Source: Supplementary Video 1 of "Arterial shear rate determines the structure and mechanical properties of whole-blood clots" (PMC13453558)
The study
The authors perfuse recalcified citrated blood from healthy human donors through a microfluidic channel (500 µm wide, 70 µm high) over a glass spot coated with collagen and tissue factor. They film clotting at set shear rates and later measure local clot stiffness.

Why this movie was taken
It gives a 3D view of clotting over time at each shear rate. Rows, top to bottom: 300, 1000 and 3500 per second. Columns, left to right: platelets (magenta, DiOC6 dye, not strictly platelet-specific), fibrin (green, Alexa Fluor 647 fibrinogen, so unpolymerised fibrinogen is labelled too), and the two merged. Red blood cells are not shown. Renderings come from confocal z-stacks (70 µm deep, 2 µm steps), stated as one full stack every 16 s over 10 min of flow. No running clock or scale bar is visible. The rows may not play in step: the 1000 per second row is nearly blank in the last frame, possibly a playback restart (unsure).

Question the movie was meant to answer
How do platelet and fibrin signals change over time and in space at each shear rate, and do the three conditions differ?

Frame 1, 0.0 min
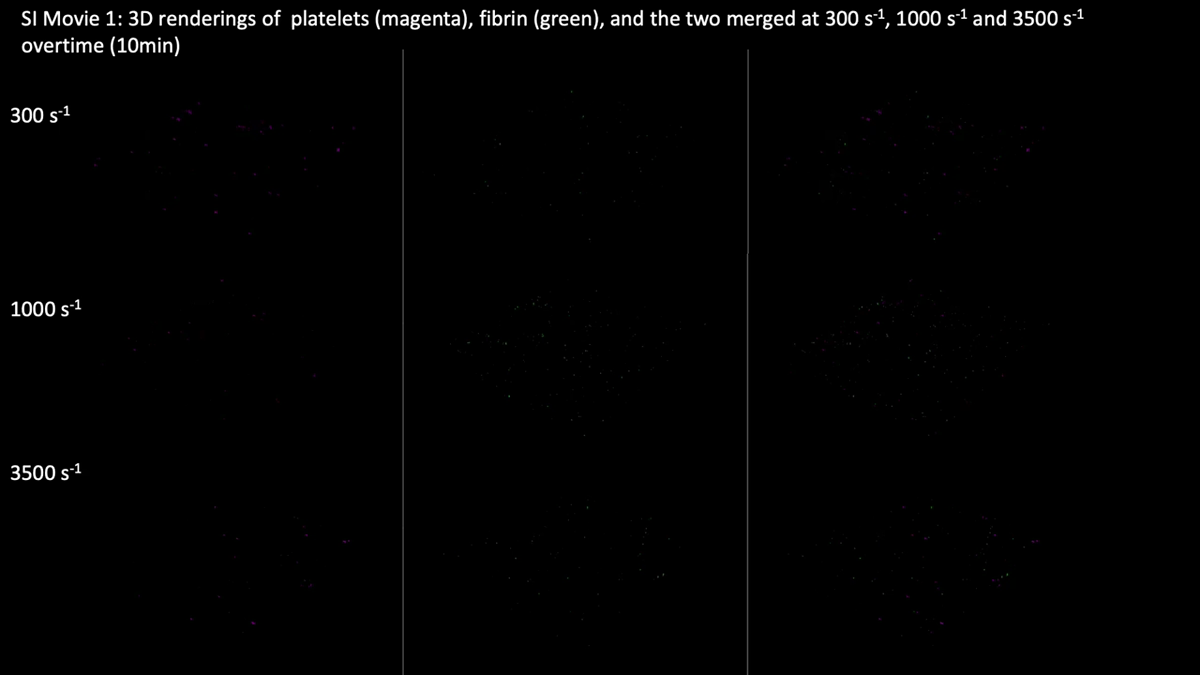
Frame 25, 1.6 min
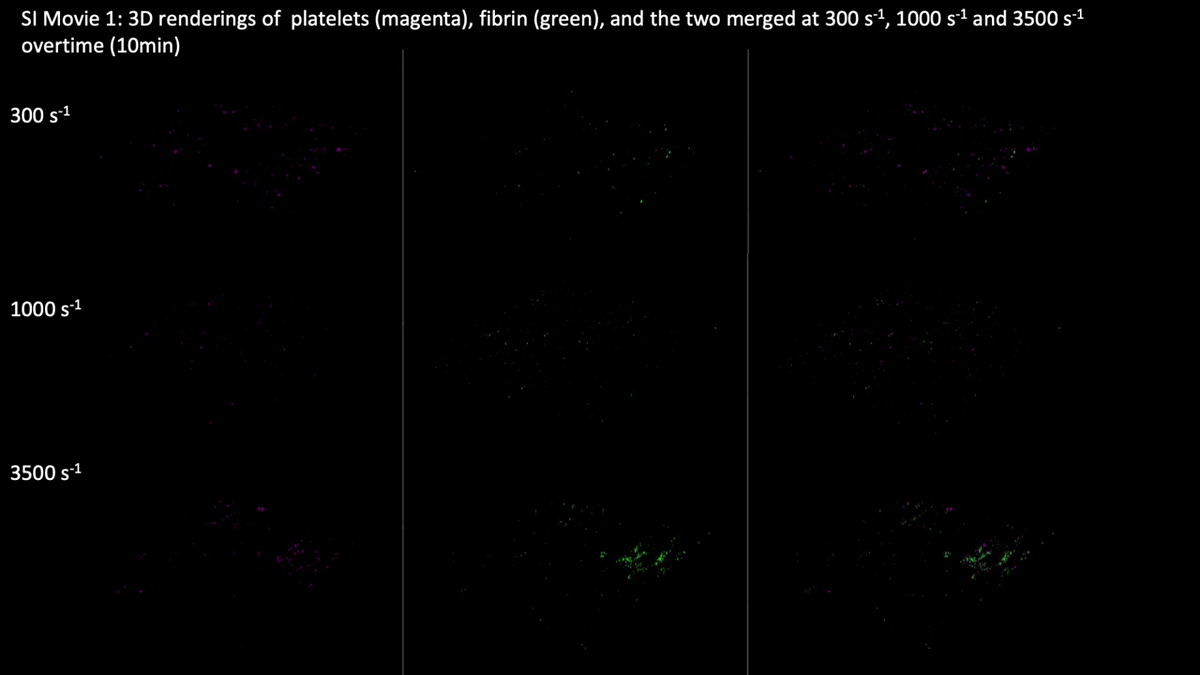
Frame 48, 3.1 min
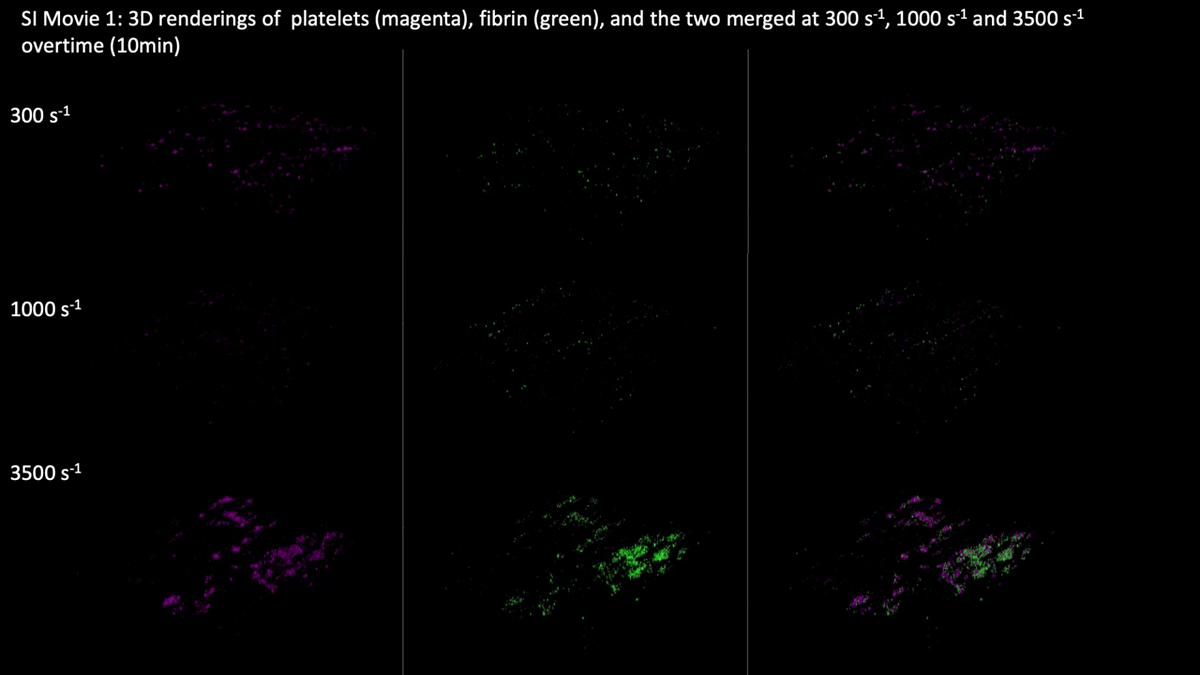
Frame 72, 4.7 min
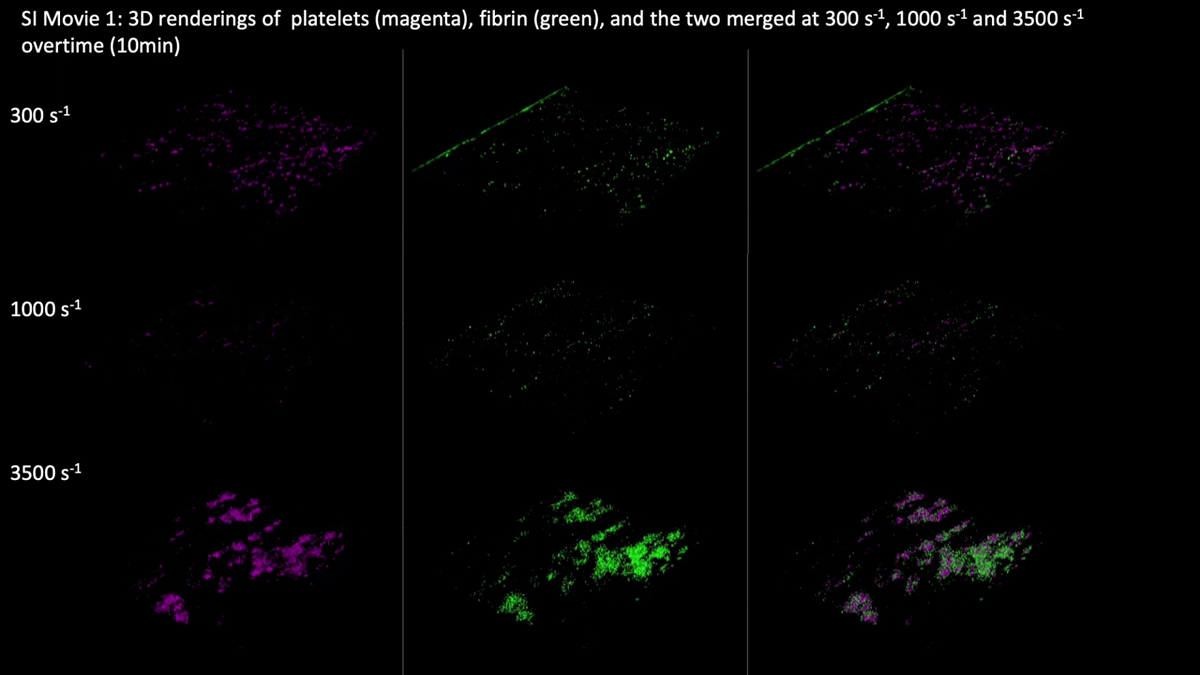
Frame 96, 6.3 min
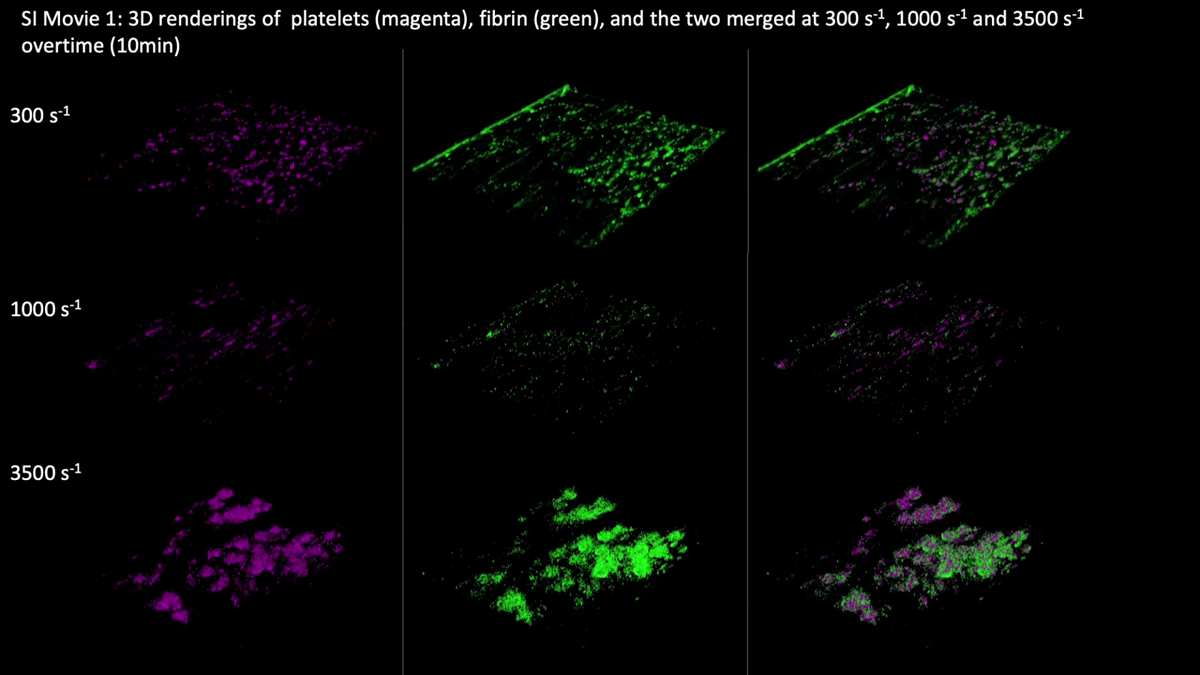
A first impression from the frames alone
The earliest and fastest-flowing clot starts fibrinogen-first at one site, while other sites in the same field start platelet-first. Seen: by 1.1 min a fibrinogen-labelled cluster stands where DiOC6 is barely above background, and at 1.6 min fibrinogen still clearly exceeds platelet signal. By 2.1 to 2.8 min the other aggregates are platelet-rich and gain fibrinogen label later. Known: high shear should favour platelets held by von Willebrand factor and wash out thrombin and fibrin monomer, so the fastest condition is not expected to show the earliest fibrinogen focus. Inference: there may be two initiation modes in one field. The first could be a tissue factor-rich patch or surface defect that makes fibrin under a few platelets, or a fibrin-bearing fragment that arrived from upstream. A higher detection threshold for DiOC6 is the main ordinary explanation.

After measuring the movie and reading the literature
Earliest high-flow clot patch is unusually fibrinogen-rich
In one fast-flow clot, the patch that lit up first carried more clotting-protein label for the same amount of platelet dye than most neighbouring patches, but platelet dye began to rise there in the same half-minute, so it is not shown that the protein came first.

The test that would settle the order, raw stacks with a sensitive platelet marker, cannot be run here, and the tests that could be run do not show fibrinogen before platelets. What survives is narrower: in 1 focus of 1 clot, the earliest patch is rich in fibrinogen label from the first states that can be compared.

At high shear, platelets are expected to be caught first on von Willebrand factor and collagen, with fibrin following thrombin. The movie changes only about every 32 s, as expected from two fields imaged in turn. The focus appears at the frame-17 state, about 1.1 min, not at frame 15. It then has 120 bright label pixels against 14 for DiOC6, but DiOC6 total has already risen 5.4-fold, against 10.3-fold for the label.

At frame 33 the label-to-platelet ratio is 2.5 in the core and 0.10-0.56 in 4 of 5 other measurable foci; the fifth touches the core's edge and matches it. At matched platelet signal the core carries about five times more label at frame 33 and twice as much at frame 56. Against this, matched levels are close at frame 17, two small foci approach the core by frame 56, and a steady twofold excess afterwards could be a gain difference.

With one absolute threshold, core blocks are fibrinogen-first 49 to 7 with 30 ties; scaled to each channel's later level, 26 to 6 with 54 ties, against 12 to 23 with 49 ties elsewhere. Label spots at frame 17 are often DiOC6-poor, yet earlier label predicts later platelets no better than the reverse. Elsewhere label also leads slightly at frames 17 and 25.

Video 6, by eye another 3500/s clot, has a label-rich earliest focus beside what looks like a bubble. Platelet dye rises there in the same state, and a 1.5-fold excess exists before growth. That is 1 of 1 for weak enrichment and 0 of 1 for order.

The likely reading, untested, is a strongly activating patch whose few platelets bind much fibrinogen, perhaps with early fibrin, helped by the brighter label. Work with the same dyes finds platelets before fibrin, faster fibrin with more tissue factor, and thresholds needed to tell fibrin from bound fibrinogen. The source paper reports platelets first and plots a slow early green rise at 3500/s, without site-by-site order. Two initiation modes remain possible but unproven.

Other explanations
1. Pure detection effect (DiOC6 dimmer or with a higher floor): explains part of the order (49:7 falls to 26:6 with 54 ties after scaling; label leads slightly in other foci too at f17-f25), but not alone the different label at the same DiOC6 in the same frame from f33 on. About 18% as the whole story; very likely as part.
2. True fibrin-first initiation on a tissue factor-rich patch or defect: for it, DiOC6-poor spots at f17 and scaled block order; against it, DiOC6 rises in the same state, and label predicts later platelets no better than the reverse (core f17-f25 0.60 vs 0.58; f25-f33 0.58 vs 0.71). About 10%.
3. Fibrin-bearing fragment from upstream: predicts a near full-size object in one state; a cloud of spots instead grows over five states. About 4%. 
4. Uneven 633 nm gain, viewing angle or depth-dependent rendering: a fixed error alone should not fall from about 5x (f33) to 2x (f56), but the constant 2x afterwards would fit it. About 13% as the whole story; cannot be excluded as part.
5. Focus age: other foci began one to two states later, and their ratio rises with time while the core's falls, so age alone does not fit, but two small foci approach the core by f56. Contributory, not scored separately.

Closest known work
Nearest, PMC7368055 (passages opened): same dyes, recalcified citrated blood, microspots with tissue factor, 150 and 1000/s. Platelet aggregates preceded fibrin whatever the spot type; more tissue factor shortened time to first fibrin; fibrin thresholds were set above values for fibrinogen binding, so weak early label can be platelet-bound fibrinogen. Differs: compares coatings every 2 min, not sites within one spot, and not 3500/s.
PMC8745329 (passages opened): collagen/TF at 1000/s, same labels; fibrin told from weakly labelled fibrinogen by threshold only. Differs: drug timing, not sites.
PMC13082137 (search opening only): computed platelet-plug microstructure and flow shape fibrin onset.
PMC5636895 (search opening only): αIIbβ3 binds fibrinogen and fibrin.
PMC6748893 (search opening only): platelet, thrombin and fibrin kinetics on collagen/TF under arterial shear.
Left as new: a site-to-site difference in early label per platelet signal within one spot, in one clot with weak support from a second. Five searches found no match; not exhaustive.

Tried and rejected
Panel misregistration (fixed 344 px offset). Fragment arriving whole (gradual growth). Fixed gain error as the only cause (excess falls from about 5x to 2x), though it remains possible for the residual 2x. Label leading platelets in lagged correlation (no lead). Same clot in Video 6 or Figure 2C (not a match by eye; not tested by registration). Frame 15 as onset (repeats state 0). My first panel limits included a divider and were corrected before any focus measurement.

